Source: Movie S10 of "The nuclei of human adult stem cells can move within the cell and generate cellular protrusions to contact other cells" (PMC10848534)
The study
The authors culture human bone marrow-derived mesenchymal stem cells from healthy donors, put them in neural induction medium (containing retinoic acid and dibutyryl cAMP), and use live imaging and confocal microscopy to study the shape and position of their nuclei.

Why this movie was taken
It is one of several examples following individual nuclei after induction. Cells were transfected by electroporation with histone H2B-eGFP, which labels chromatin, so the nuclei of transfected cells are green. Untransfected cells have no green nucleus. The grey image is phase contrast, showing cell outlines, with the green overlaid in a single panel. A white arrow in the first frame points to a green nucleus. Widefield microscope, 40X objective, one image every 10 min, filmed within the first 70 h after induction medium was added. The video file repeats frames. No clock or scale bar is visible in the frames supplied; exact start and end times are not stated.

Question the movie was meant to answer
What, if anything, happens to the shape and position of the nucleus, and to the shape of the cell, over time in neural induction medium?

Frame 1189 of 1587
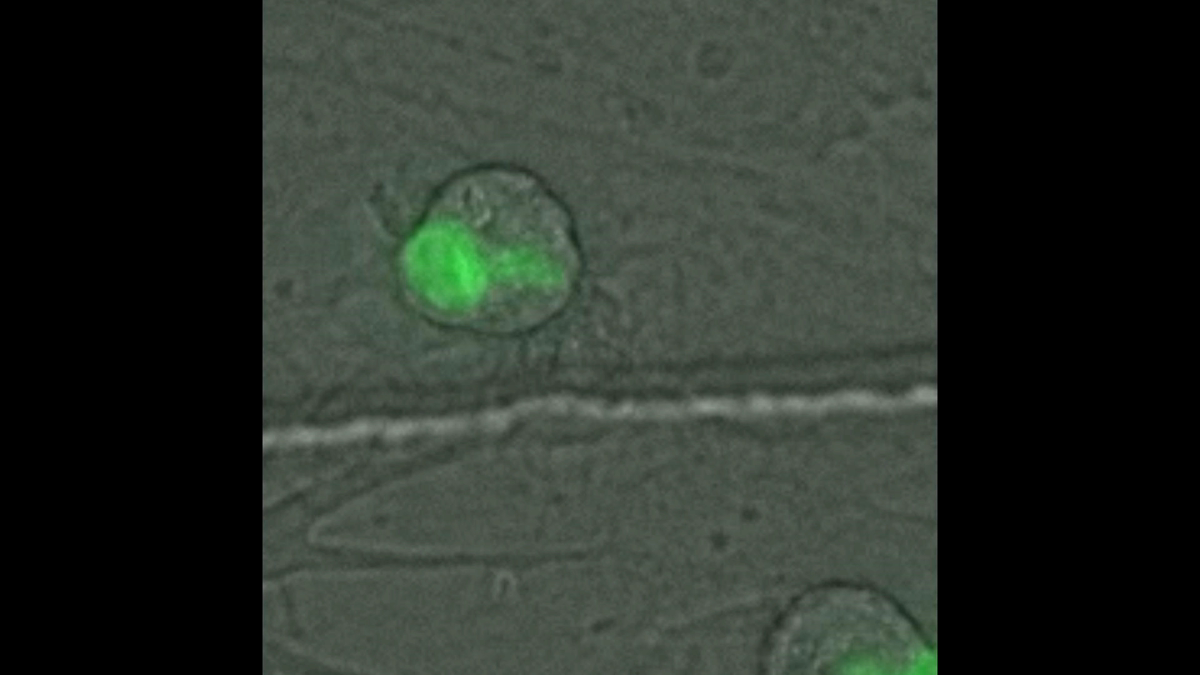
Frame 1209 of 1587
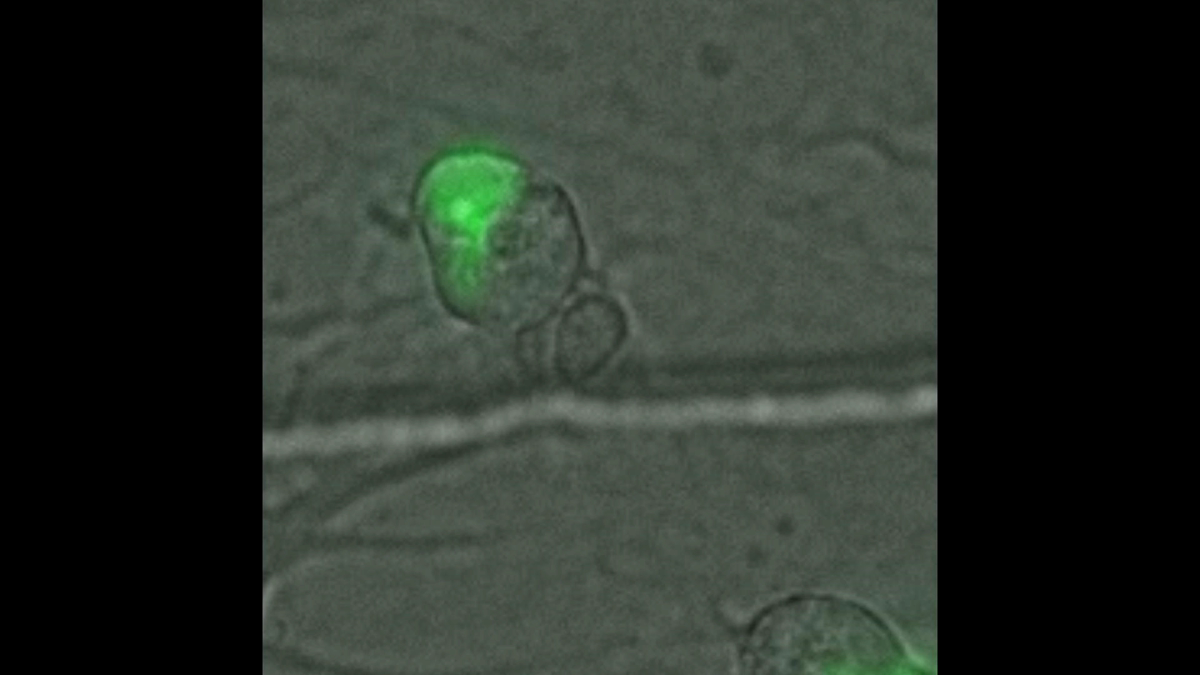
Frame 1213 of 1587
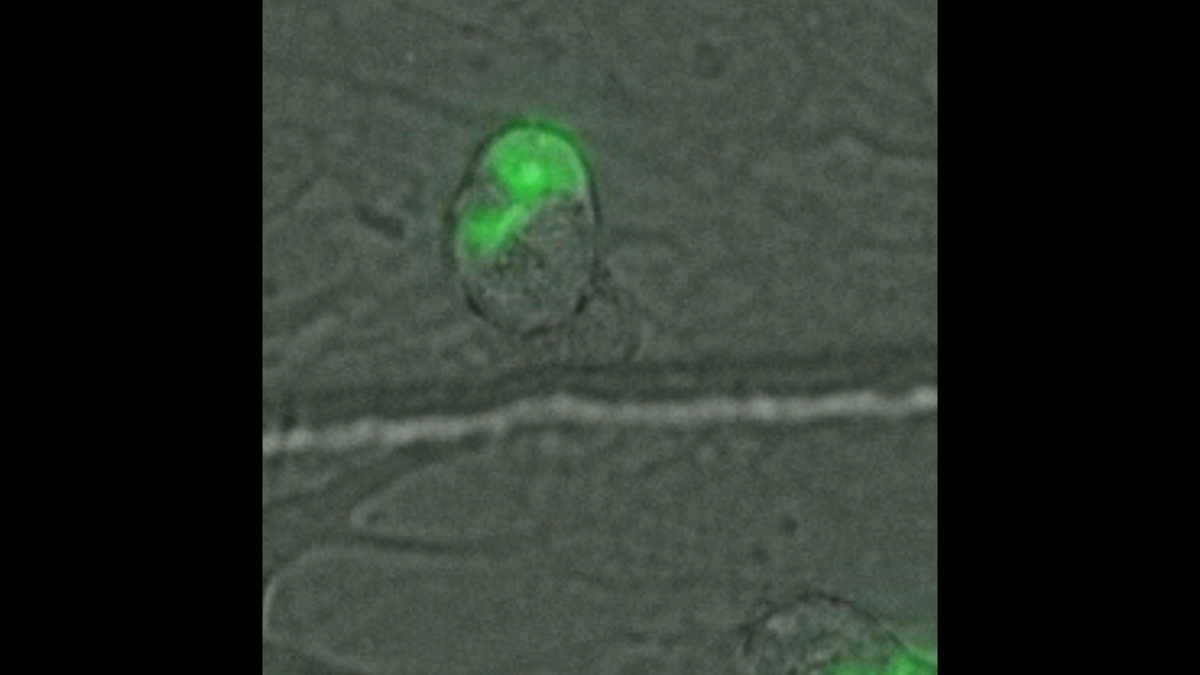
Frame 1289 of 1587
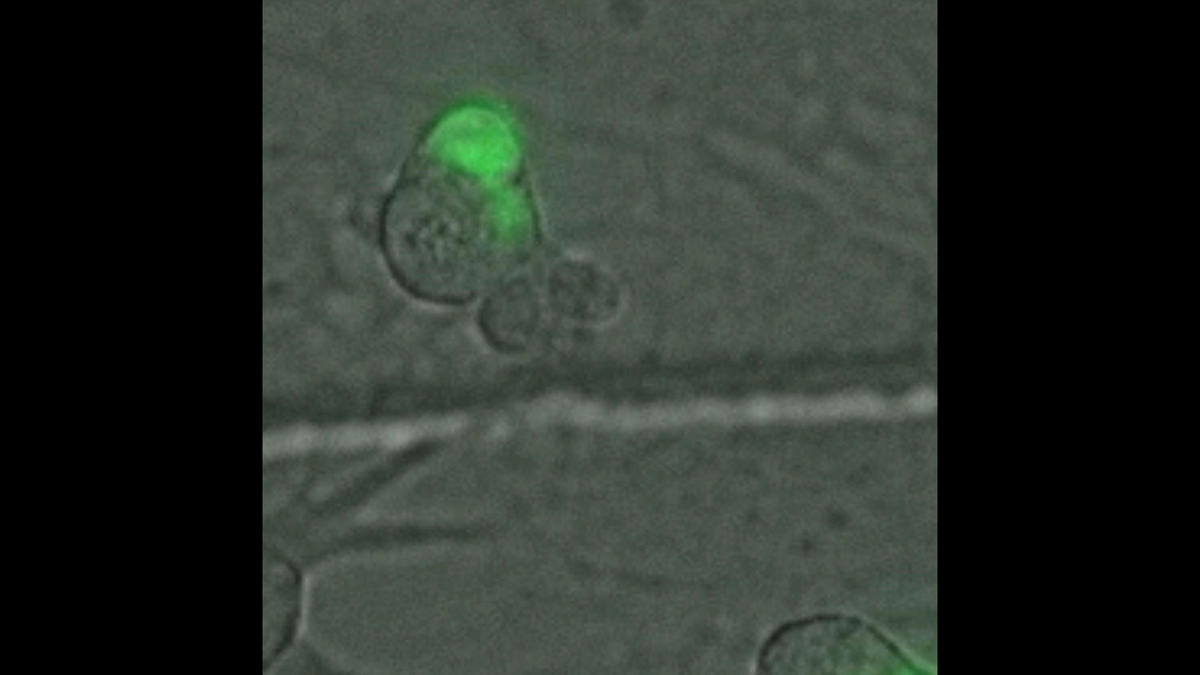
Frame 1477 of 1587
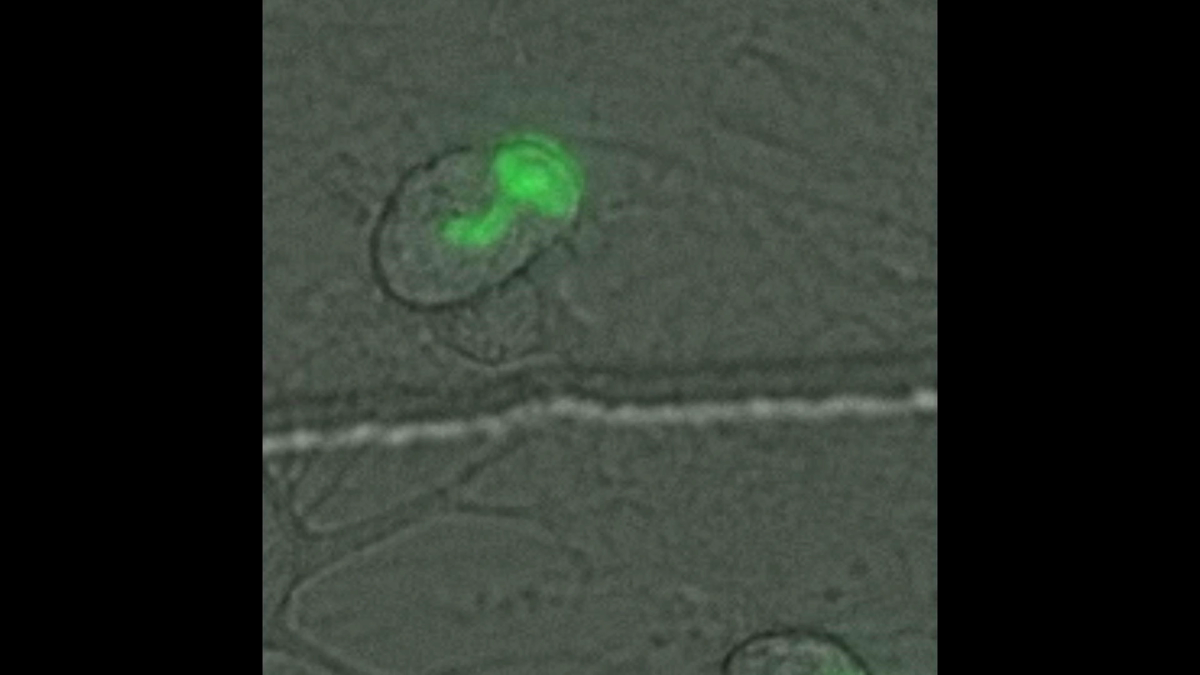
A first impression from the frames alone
An anucleate part of the cell seems to alternate between a spread lobe and rounded spheres at one site. Frames: a thin granular patch (1177-1189) gives way to two sharp rounded profiles (1209), which are distinct granular spheres again at 1289. A small sphere remains at 1313, a broad thin-edged lobe takes that place (1403-1494), and a granular sphere lies there at the end (1539-1585). The nucleated body stays rounded throughout. Established: ordinary blebs usually retract within minutes, and anucleate cytoplasts can adhere, spread and round up. Inference: a tethered, organelle-containing, cytoplast-like domain may keep its ability to spread after the main body has lost it. Focus shifts exaggerate some transitions, and continuity from one body to the next is not proven.

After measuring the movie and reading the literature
A lobe without labelled chromatin rounds and re-spreads
Beside one rounded human stem cell in one movie, material without detectable labelled chromatin appeared as a flat lobe, then as one or two small spheres, then as a larger spread lobe, and last as a sphere over about 11 hours, but the movie cannot prove that it was one lasting piece or that all of it belonged to that cell.

Continuity, ownership, adhesion and cause cannot be tested in this file: it has no membrane, actin, cytoplasmic or death label and one plane every 10 min. What follows concerns one cell in one movie.

The observation holds. After repeated frames are removed the movie has 254 images, and the event spans images 187-254, about 11 h. A fan appears at the drawn-out apex of the rounded, H2B-labelled cell (frame 1165), becomes a lobe (1183), then one or two granular rounded bodies (1246, 1282). These shrink (1309, 1339), and almost nothing is visible at 1345. A broad thin lobe with a bright margin then occupies the place (1369-1426), becomes a granular dome (1444-1570), and is a sphere in the last image.

Focus matters. Grid-line width shows that three views the reader leaned on (near 1209, 1289 and 1358) are defocused. In matched focus the lobe-sphere-lobe order remains, and outlined area rises about six-fold from 1339 to 1402, about 100 min, though the outlines are hand-drawn and partly guessed. The last sphere lies in a different plane, so that transition is weaker. Lobe signal is within 1% of nuclear H2B signal in eight of nine frames and 3.3% in the ninth, probably glow.

The interpretation is partly supported. Origin at the apex and continued contact favour outgrowths of the marked cell (inference, about 50%). The near disappearance and two-body stages fit successive blebs at least as well as one enduring domain. A bright arc beside the lobe stays in place while the granular edge withdraws, so a neighbour's margin may contribute (about 30%). That the main body has lost its ability to spread is not shown.

It did not repeat in 0 of 3 other induced phase-contrast movies; MOESM10 has sheet-like material without rounding. The uninduced control was only sampled.

The text read attributes protrusions to nuclear movement and a word search for bleb or fragment terms is empty, yet Fig. 5 shows the sphere, unmarked, at +34:00 and +43:50. Fig. S4B, which cites this movie, was not opened. The nearest opened paper is PMC4773234, bleb-plus-lamellipodium protrusions in mesenchymal precursors; nucleus-free blebbisomes are next (PMC11906356). Only the slow sequence beside a rounded induced cell is left as new. It is a real, minor event of a known kind, useful as a candidate protrusion without a nucleus.

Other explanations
1. Successive blebs versus one persistent domain: both fall under the best explanation; the near loss at 1345 and the two-body stages favour succession.
2. Margin or fragment of an unlabelled neighbour supplying some or all of the spread phase: about 30%. For: untransfected cells carry no label; thin processes and arc-edged flat areas lie nearby; a bright arc at x 555-600 stays roughly in place from about 1420 to 1534 while the granular edge withdraws. Against: the first fan starts at the marked cell's apex; spheres of 5-8 um are small for a whole cell.
3. Apoptotic or injury blebbing or a shed fragment: about 15%. For: serum-free, electroporated culture with debris, no death marker. Against: no lysis or nuclear fragmentation by the end, and the broad later spreading.
4. One unchanged object varying only with focus: about 5%. Against: matched-focus order and about 6-fold area change. Focus does exaggerate edges near 1207, 1288 and 1357, and weakens the last transition.

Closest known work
Nearest: PMC4773234 (passages opened): mesenchymal precursors show lamellipodia combined with blebs at the leading edge, and blebs on newly seeded rounded cells. Same: cell class, lamella and bleb forms. Differs: bleb retraction about 2 min, in seeding or migrating cells; here states last from tens of minutes to hours beside a rounded induced cell.
PMC11906356 (passages opened): blebbisomes, released organelle-rich bodies without a nucleus, average about 10 um. Same: size range, no nucleus, changing shape. Differs: they are released and left behind; release is not shown here.
PMC8187441 (passages opened): earlier neural-induction time-lapse; the passages found concern nuclear remodelling.
PMC10165398 (abstract only): partial adhesion loss triggers rounding. PMC7500557 and PMC12341899 (abstracts only): enucleated cells.
Left as new: only the slow lobe-sphere-lobe sequence beside one such cell.

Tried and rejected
Focus-only explanation: rejected for the first two changes by matched-focus frames, not for the last sphere. Repeated frames: removed; the sequence remains. Hidden H2B chromatin: within 1% of nuclear signal in 8 of 9 frames, 3.3% in the ninth. Kymograph: uninformative because the body moves. Median images did not resolve whether the nearby arc belongs to a neighbour. Automatic segmentation not attempted, edges being near noise. 'The main body lost its ability to spread': dropped as untested. The second labelled cell is cropped by the frame and was not scored.

